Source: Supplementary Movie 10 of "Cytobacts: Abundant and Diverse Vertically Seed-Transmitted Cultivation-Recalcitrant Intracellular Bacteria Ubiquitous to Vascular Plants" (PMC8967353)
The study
The authors survey about 100 genera of vascular plants by bright-field microscopy of fresh tissue, asking whether bacteria live inside plant cells. They also use culture plating and DNA sequencing on selected plants.

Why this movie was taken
It is one example from the survey, most likely rice (Oryza sativa), coleoptile tissue. Tender tissue was surface-sterilized, cut by hand with a razor blade into sections about 30–50 µm thick, rinsed, and viewed live under oil immersion at 1000×. Sections were mounted in filtered sterile water or dilute safranin; which was used here is not stated. There is no fluorescent marker or bacteria-specific label, so small particles are judged only by size, shape and movement. Single panel; no scale bar is visible. The printed clock runs from 00:00:00 to 00:00:20, read as 20 s. The focal plane appears to differ between the first and last frames.

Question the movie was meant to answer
Are small particles visible in this tissue, where are they relative to the cells and cell walls, and do any of them move?

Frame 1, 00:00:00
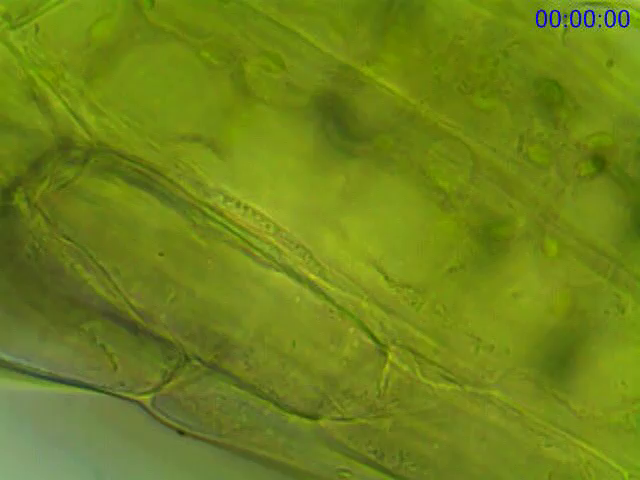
These are freshly cut, elongated plant cells, probably from a rice coleoptile, the sheath that protects the emerging shoot. Such cells normally lengthen by water uptake into a large central vacuole, which presses the cytoplasm into a thin layer against the wall. In intact cells, actin and myosin drive streaming in that layer, carrying mitochondria, lipid bodies and other small organelles. Some of these are about as big as bacteria, so the movie probes where small particles sit and whether any move by streaming, Brownian jiggling or self-propulsion.

At the start, the tissue keeps its architecture: narrower cells, probably epidermal, line the free edge, and longer cells with broad, clear interiors, consistent with vacuoles, lie deeper. Fine granules line up in a row beside a long wall between neighbouring cells, and others form short strings and clusters, as expected of peripheral cytoplasm or strands crossing a cell. The larger, rounded bodies in the deeper cells are probably plastids, and a bigger, grainy oval near a wall may be a nucleus. The granules could be organelles, bacteria or debris released by cutting; overlapping cell layers make it hard to place them inside a cell or in the wall space. One frame cannot show movement, so streaming and viability remain open.

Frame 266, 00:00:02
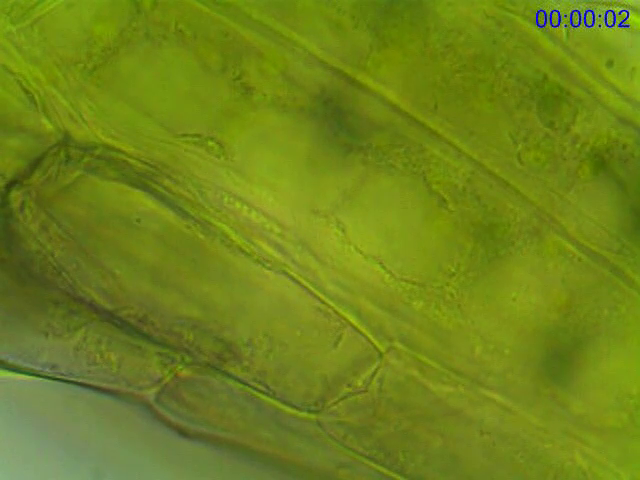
Small particles jiggle inside the large elongated cell. For the first second focus barely changes: the walls, plastids and most granules beside the walls hold still, while isolated specks in the clear interior wander irregularly, some by less than a plastid's diameter and some by about one. The fixed surroundings rule out drift of the slice. The specks probably undergo Brownian motion in watery fluid, most likely vacuolar sap, though fluid above or below the cell is possible. Organelles, debris and bacteria would all jiggle like this.

Focus then passes to another depth, so walls that look displaced are sloping boundaries cut at a new level. In the deeper cells, fine granules form irregular threads and patches around the broad clear areas, as expected where thin cytoplasm wraps a vacuole. Granules also become clearer in the outer cells, near the wall facing the large elongated cell.

The row beside the long wall keeps its place and spacing while its dots switch from dark to bright, a focus effect, so it is not visibly streaming. Such regularity could also mean wall sculpturing, such as pits, so my earlier reading as peripheral cytoplasm is less certain. No speck runs steadily in one direction, so I see no swimming.

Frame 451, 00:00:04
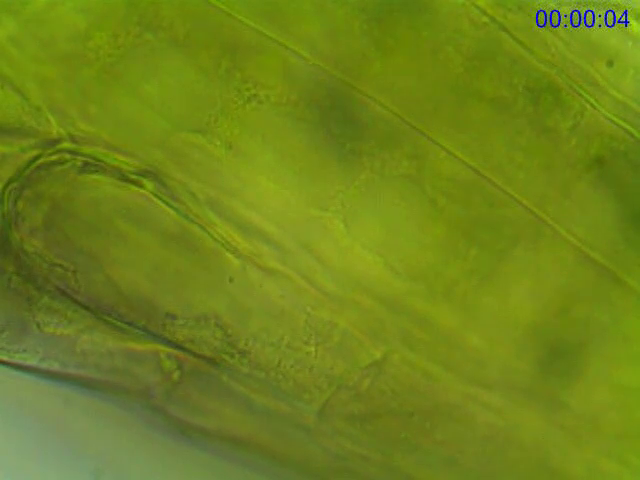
Several small specks jiggle in place inside the large elongated cell, through the clear region that is probably its vacuole. Focus reaches them one after another along the cell's long axis, and this mimics a single particle travelling toward the end wall. It is not one: the middle speck is still visible when the one nearer the end wall sharpens, and a third keeps its own place farther back. The first two can be followed for more than a second, each wandering irregularly within less than a plastid's diameter. That is the random walk expected of a particle free in watery fluid, with no sign of flow carrying them together or of swimming. Their identity stays open, since small organelles, debris and bacteria can all jiggle.

Focus has also moved toward this cell's upper or lower face, so its end wall fades and a broad granular layer appears near its outer flank, consistent with cytoplasm against the wall. Those granules show no clear shared flow, so streaming remains unproven.

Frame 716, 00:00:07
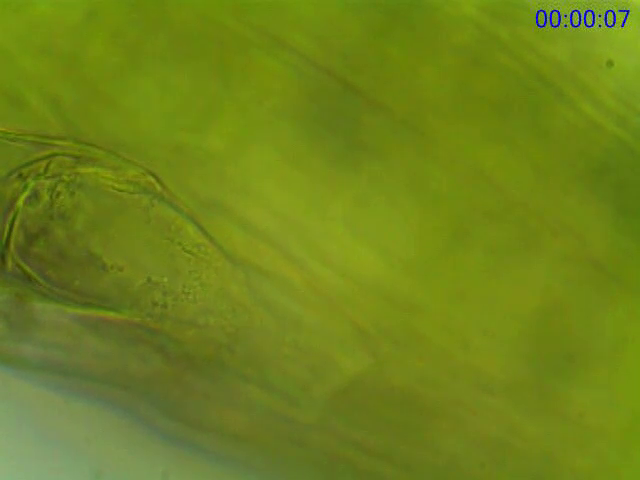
The large elongated cell now shows the thin cytoplasm lining one of its faces, as focus leaves the vacuole and nears the cell's upper or lower surface. Its outline narrows and its far end wall fades, as expected of a curved wall cut near its surface, so the cell is not shrinking. Granules in patches and short chains appear across this face and crowd into the rounded end, consistent with organelles in cortical cytoplasm, although bacteria there would look similar. Once sharp, they keep their arrangement, so they are held in place and not streaming. A short, straight line near the inner side wall gives way to a granular row, possibly a cytoplasmic strand or a fold.

Before this layer sharpened, at least four separate dark specks shared the clear interior and could be followed for around a second. Each wandered irregularly by no more than about a plastid's diameter, and in the longest path the area explored grew in proportion to time, as Brownian motion predicts; steady swimming would spread faster. The cell thus holds two populations: particles free to diffuse, probably in vacuolar sap, and granules fixed in the layer against the wall. Freedom to jiggle does not tell bacteria from free organelles or debris.

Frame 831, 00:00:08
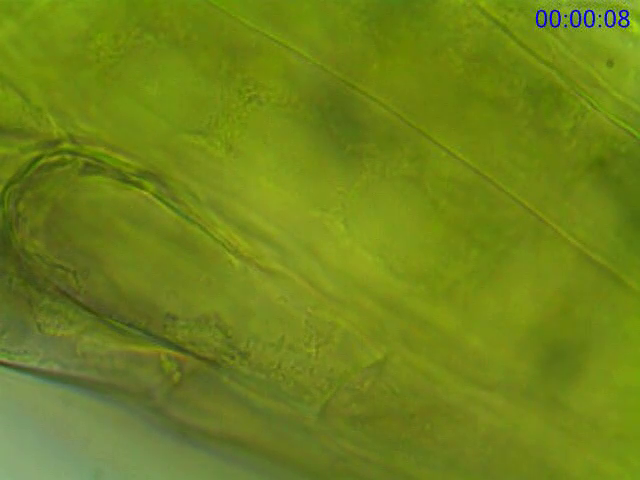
The large elongated cell keeps its granules fixed in a thin layer around a clear interior, as expected of cytoplasm wrapped around a vacuole. As focus leaves the cell's face and returns toward mid-depth, the granules spread over that face give way to patches along the outer flank and near the far end wall, leaving the middle clear. These patches repeat, granule by granule, the pattern seen at this depth about 00:00:04, so the apparent outward shift is only the curved layer cut at successive levels. Nothing in the layer has visibly streamed for nearly four seconds. The short line near the inner side wall likewise merges with the wall, so it looks more like a fold or ridge of peripheral material than a strand crossing the vacuole. The end wall returns, confirming that the cell never shrank.

A few isolated dark specks sharpen in the clear interior and fade within a fraction of a second as focus passes them. They probably belong to the jiggling population seen earlier; this pass is too brief to show any swimming. The neighbouring deeper cells again show granular threads around clear areas, suggesting the same organization. Organelles explain these layers well, though bacteria cannot be excluded.

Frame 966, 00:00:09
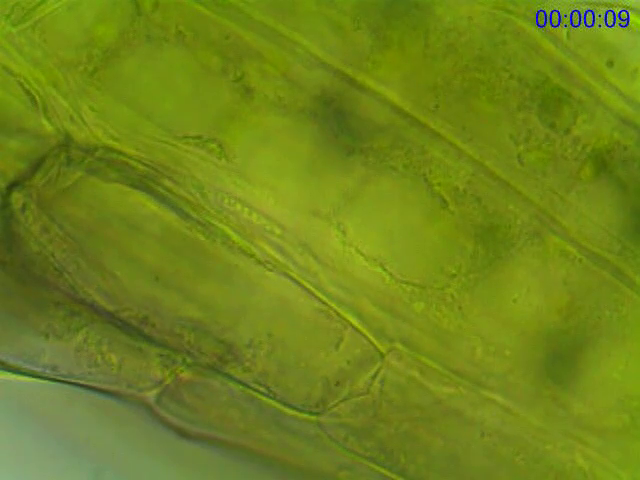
The large elongated cell is now cut near mid-depth, so its walls close into a full outline and its end wall meets the side walls at sharp junctions. The small cells along the free edge also show their cross wall, which strengthens the reading of a surface layer. Granules fade from the big cell's face and remain mainly beside its outer wall and near its end wall, as expected of thin cytoplasm around a vacuole.

A deeper cell shows the same arrangement more clearly: granules trace a curved rim around a clear, rounded area, with no distinct wall along that rim, so it is probably cytoplasm bordering a vacuole, though an air space cannot be excluded.

Both the evenly spaced row beside the inner long wall and the irregular granular threads return exactly where they lay at this depth at 00:00:02. Staying put therefore does not single out the row as a wall feature; pits and stalled cytoplasm would both do it. It does show that these layers have not streamed for over six seconds, perhaps because cutting halted them.

Inside the large cell, specks sharpen and fade at scattered positions, and one late speck shifts slightly back and forth, consistent with Brownian jiggling. I see no streaming or clear swimming.

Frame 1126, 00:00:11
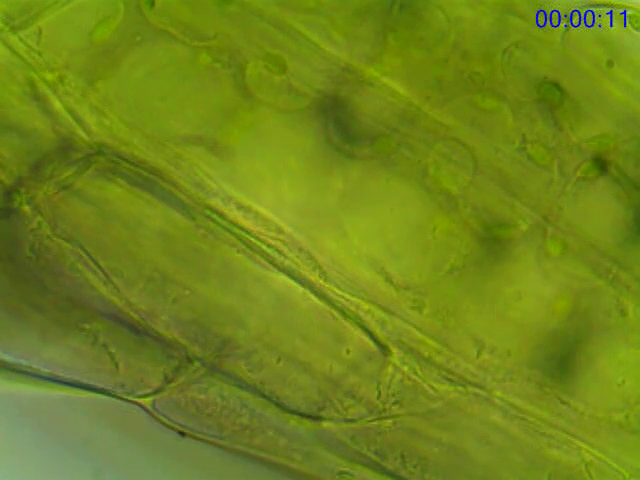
The deeper cells now reveal their plastids: compact, lens-shaped bodies, probably chloroplasts, several lying against or inside thin-walled, rounded outlines. They sharpen in place as focus deepens, so they were already there. The clearest small rounded outline is the grainy oval I first read as a possible nucleus: it is more than twice a plastid's width, with plastid-like material along one side. It could still be a nucleus with a plastid pressed against it. In other plant tissue, chloroplasts in cut cells mounted in water can take up water; the envelope balloons out and pushes the thylakoids to one side, and that would look similar, as would a small vacuole. If this is swelling, some cells are osmotically damaged, which could explain the absence of visible streaming.

The granules beside the inner long wall form a band several dots wide in places, and dot for dot this is the band present at the start. It has therefore not flowed in about ten seconds. Its irregular parts fit peripheral cytoplasm, or particles in a space between cells, better than wall pits. Bacteria remain possible.

Some specks near the large cell's end wall shift irregularly while nearby walls hold still, so jiggling continues there; none swims away.

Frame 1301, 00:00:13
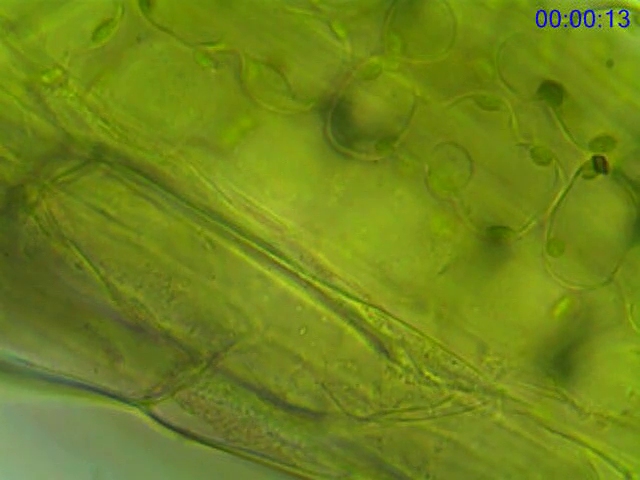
The deeper cells hold their plastids along thin, curved boundaries that run from one plastid to the next and meet at junctions, like films in a foam. This fits thin cytoplasm squeezed between vacuoles or large vesicles better than swelling of every plastid, so I narrow my earlier suggestion: only the small rounded body with a plastid at one side still looks like a possible swollen chloroplast, and a nucleus or small vacuole beside a plastid would look much the same. Its thin rim bulges into the cell from the boundary. Rounded cell walls could also give some of the larger outlines. The outlines sharpen where they were already faint, so focus revealed them; nothing inflated. A dark, angular body beside one plastid cluster may be a crystal, a gas pocket or debris.

In the large elongated cell, granules reappear along the outer flank. Others now fill the narrowing wedge beyond its inner end corner, either in a space between cells or in a neighbour's cytoplasm. A curved granular string in an outer cell blurs without travelling. Several specks in the large cell's clear region can be followed; each shifts irregularly over a fraction of a plastid's diameter, as Brownian motion would do. I see no streaming or swimming.

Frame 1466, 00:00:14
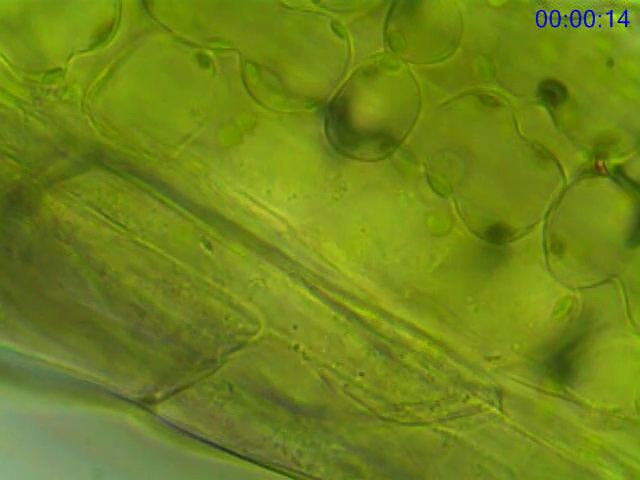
The outer cell at the free edge now shows its true end: its cross wall runs inward, rounds a corner and continues as a long side wall, so at this depth the cell reaches under or over the large elongated cell. This outline emerges in place as focus shifts, while the earlier oblique wall and its granular patch blur. I therefore withdraw my confident placing of the outer-flank granules in the large cell, since some may belong to this overlapping neighbour.

In the deeper tissue, the boundaries sharpen into smooth, continuous outlines with plastids pressed against them, as peripheral cytoplasm around vacuoles would hold them. They could be tonoplast-bounded films or the thin walls of rounded parenchyma cells; their continuity makes walls more plausible than I allowed.

One dark, elongated particle near the large cell's inner wall sharpens and stays put for about half a second, so it is probably attached or trapped. Just beyond the outer cell's rounded corner, by contrast, a dark speck can be followed for more than a second as it wanders irregularly by less than a plastid's diameter, and another near it also shifts. They are probably free in fluid and driven by Brownian motion. I see no streaming or swimming.

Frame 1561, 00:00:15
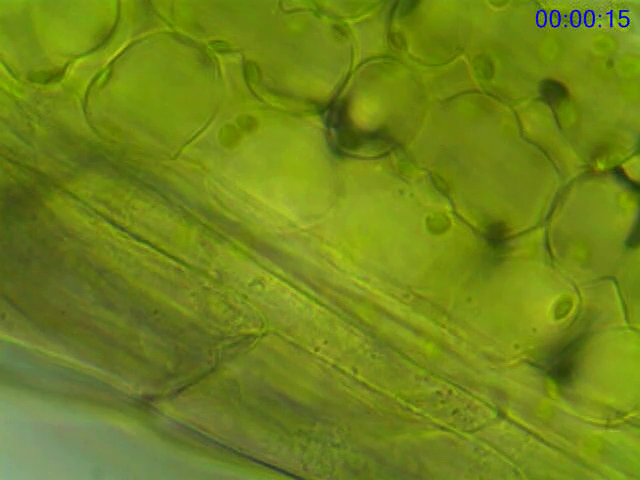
The deeper tissue now reads as rounded parenchyma cells, each with plastids held against its wall, probably by thin cytoplasm around a large vacuole. Their smooth outlines meet at angular junctions and another faint, rounded outline emerges, so cell walls now fit better than vacuole films. The small rounded body I thought might be a swollen chloroplast fades inside one such cell while the plastid beside it stays sharp against the wall. It therefore lies in the cell's interior at another depth, as a nucleus, a small vacuole or a swollen envelope could, and is separate from the wall outline. Dark, sharp-edged bodies sit at several junctions, where gas trapped in intercellular spaces would refract light strongly, so I now prefer air pockets to crystals or debris.

Among the elongated cells, a narrow compartment closes at a short oblique end wall, with a cluster of dark granules just inside. The cluster stays there, but some dots shift slightly relative to one another as they sharpen, so they are probably loose and jiggling in confined fluid rather than fixed in the lining. Organelles or confined bacteria would both do this. Granules near the outer cell's rounded corner emerge in place, while the stationary elongated particle blurs out. I see no shared flow or swimming.

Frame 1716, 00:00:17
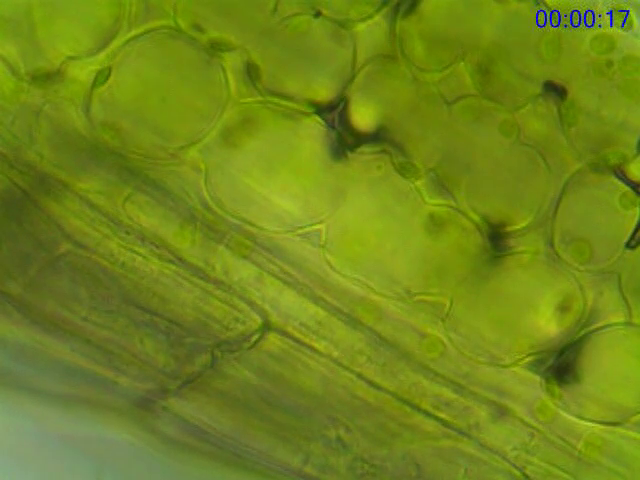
The parenchyma cells now show nearly complete rounded outlines, including those bordering the elongated layer, and their walls part at the corners around small angular gaps. This supports walled cells with intercellular air spaces, which carry gas through such tissue. In many vascular plants such spaces form when neighbouring cells separate along their shared walls [PMC4488600]. The dark bodies fit this: the largest sharpens into a concave-sided wedge filling the space between rounded cells, as trapped gas would. Some plastids blur in place while others sharpen, so each cell probably holds them at several depths in its thin peripheral cytoplasm.

The outer cell's end wall now joins the long side wall at a sharp junction. Part of this end wall looks doubled and kinked, probably a sloping or folded wall, though protoplast pulling away cannot be excluded. Fine granules persist just inside that corner, but the cluster in the narrow compartment fades together with its end wall, so it simply lies at another depth. A dark speck inside the outer cell can be followed for nearly a second and a half, wandering irregularly over about half a plastid's diameter, more than its fixed surroundings. It is probably jiggling in fluid. I see no streaming or swimming.

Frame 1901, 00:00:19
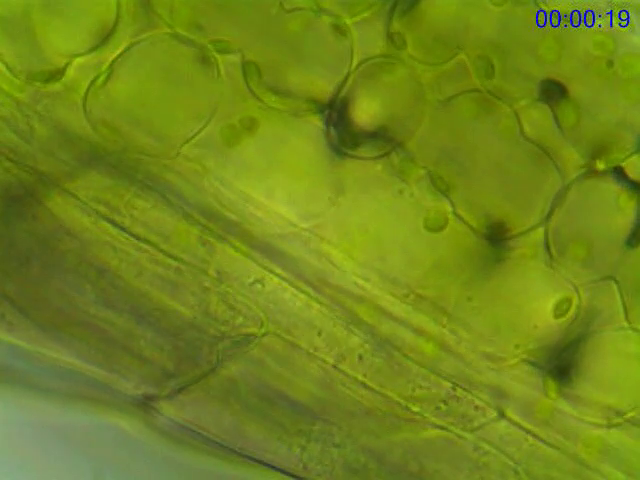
The parenchyma cells hold most of their plastids still. Focus stays nearly steady for almost a second, making this a fairer test than before, yet no plastid visibly travels along its wall and fine granules show no shared flow. When focus returns close to the 00:00:15 level at the end, most plastids lie where they were nearly four seconds earlier, and one is displaced by only a fraction of its width. Cytoplasmic streaming therefore seems absent or too slow to see here, whether from cutting stress or the tissue's normal state.

That return is abrupt. One parenchyma cell loses its outline while two plastids sharpen where a dark blur already lay, so they probably sit in cytoplasm lining its upper or lower face. The gas wedge loses its crisp concave sides beside a newly sharp round outline, probably a neighbouring cell cut at another level.

Among the elongated cells, the narrow compartment regains its short end wall and the granule cluster just inside, supporting my view that the cluster had only left focus. Its dots, however, are arranged differently from before, unlike the plastids and walls, so they are probably loose particles jiggling in confined fluid. Separate dark specks now appear along this compartment too. They could be organelles or bacteria; their sudden appearance gives no path.

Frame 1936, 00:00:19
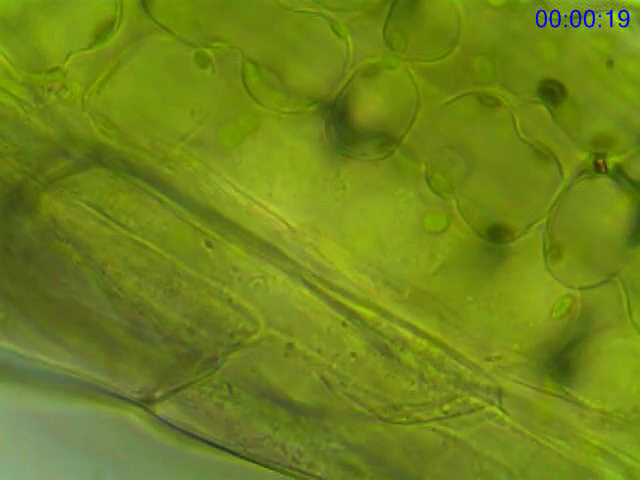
The tissue shows no new activity in this fraction of a second; another focus change exposes more of its structure. Several parenchyma cells close into fuller rounded outlines. The round body beside the gas wedge gains a complete rim with plastids against it, supporting a walled cell with peripheral cytoplasm. A small, angular, highly refractive body sharpens again at another cell junction, where a gas pocket or crystal would fit.

In the elongated layer, the narrow compartment's short end wall gives way to a curved, tapering boundary, probably a sloping wall or overlapping cell, though a retracted protoplast cannot be excluded. Granules remain crowded inside this end, as particles confined there would. The dark, elongated particle beside the long wall reappears where it lay about five seconds earlier and holds its place, so it is attached to the wall or part of it. Specks free in the clear region beyond the outer cell's rounded corner sharpen too, but the interval is too short to follow them. Particles are therefore present in a fixed and a loose population, while their identity as bacteria or organelles is unresolved. I see no streaming or swimming.

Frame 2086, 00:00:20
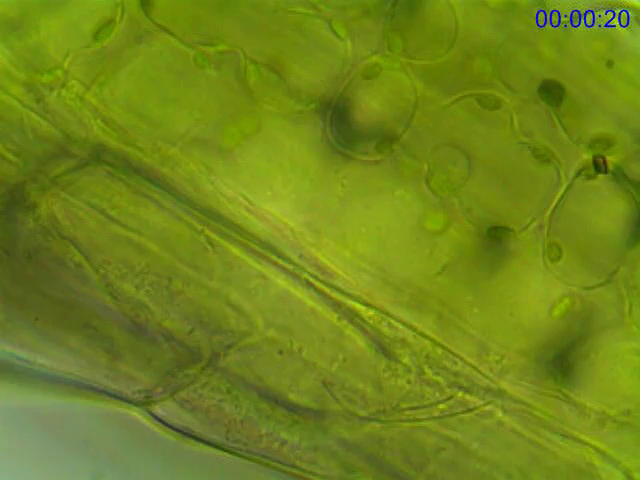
Loose particles jiggle clearly in the elongated cells while their surroundings stand still. Focus is almost steady for more than a second, and just beyond the outer cell's rounded corner three or more dark specks wander independently, by up to about a plastid's diameter, without moving off together. For most of them the area explored grows roughly in proportion to time, while one levels off as if confined. This is what Brownian motion in fluid, perhaps a vacuole, predicts. Some granules inside the narrow compartment's end move similarly. Live bacteria jiggle too, so this does not identify them.

The outer cell's crisp end wall broadens into a blurred band, as a sloping wall would, and granular patches sharpen on both sides of it. These patches, and many granules in the wedge beyond the large cell's end, repeat the arrangement seen at this depth about seven seconds earlier, so the cytoplasm lining has not streamed. The dark particle beside the long wall becomes a short oblique line in place, so it may be part of the wall.

In the parenchyma, one plastid lies about a quarter of its width nearer its wall and is more oval than before, while most neighbours have not moved; it probably turned or was nudged locally. The small rounded body with a plastid at one side returns unchanged; nucleus, swollen chloroplast and small vacuole all remain possible. I see no swimming.

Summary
This freshly cut slice, probably rice coleoptile, has elongated cells along its free edge and rounded, vacuolated parenchyma beneath. Each cell appears to hold a thin layer of cytoplasm around a clear vacuole. Most visible change over the 20 s came from focusing back and forth through this structure, so several depths were seen twice.

Granules lay beside the walls of the elongated cells from 00:00:00. At about 00:00:07 focus reached one face of the large cell and showed its granular lining, which gave way to a clear interior by 00:00:09. From 00:00:11 plastids sharpened along curved boundaries. At 00:00:17 rounded walls, angular corner spaces and dark wedges showed parenchyma with probable gas-filled spaces.

Two kinds of particle behave differently. Most granules in the layers against the walls stayed put: at matching depths the row beside the long wall repeated dot for dot after about 10 s, and the irregular patches and threads after about 4 to 7 s. Isolated specks in the clear interiors jiggled from the first second to the last, while walls beside them held still. The sustained streaming that carries organelles in many living plant cells was therefore not seen; a stall after cutting, cell damage or a naturally quiet tissue could explain this.

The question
Small particles are clearly visible. Fixed granules sit against the walls, on the large cell's face, in an outer overlap zone and in the wedge beyond the large cell's end. Many probably lie in peripheral cytoplasm, but overlapping cells leave some placements uncertain, especially in the wedge, which could be a space between cells. Loose specks lie in the large cell's clear interior, beyond the outer cell's rounded corner and in the end of a narrow compartment.

Some do move. The specks that could be followed, many for around a second, wandered irregularly by up to about a plastid's diameter, and the clearest paths spread in proportion to time. This is Brownian motion, with no convincing swimming. The apparent traveller at 00:00:04 was several specks entering focus in turn. Similar particles in banana have been interpreted as bacteria, partly from staining [PMC4038436], but jiggling alone cannot tell bacteria from small organelles, lipid bodies or cutting debris.

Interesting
1. Granules in the wall layers stay fixed while specks in the clear interiors diffuse. The contrast suggests a gel-like or stalled cytoplasm beside a watery vacuole. Confidence is high for the contrast, moderate for the compartments, since fluid above or below a cell is possible. A vacuole dye and a viability dye would test this, and bacteria-specific labelling would ask whether the jiggling specks are bacteria.

2. One parenchyma plastid was round at 00:00:13 and more oval at 00:00:20, about a quarter of its width nearer its wall, while most neighbours stayed put at the same depth. It probably turned or shifted locally without streaming. Confidence is moderate for the shift, low for its cause. Fixed-focus imaging of chlorophyll fluorescence, with and without an actin inhibitor, would test it.

3. Dark, concave-sided wedges at parenchyma corners (00:00:17) suggest gas that stayed between cells after mounting in water, perhaps part of the tissue's aeration pathway. Confidence is moderate to high for the wedges, lower for the small angular body at 00:00:13, which could be a crystal. Vacuum infiltration should clear gas, while crystals would persist and may shine between crossed polarizers.

4. A small rounded body, over twice a plastid's width with a plastid-like body at one side, is present from 00:00:00 and unchanged whenever its depth returns. It may be a nucleus with a plastid beside it, a chloroplast swollen by water after cutting, or a small vacuole. Confidence in any one is low. A DNA stain, chlorophyll fluorescence and mounting in isotonic medium would separate these options.

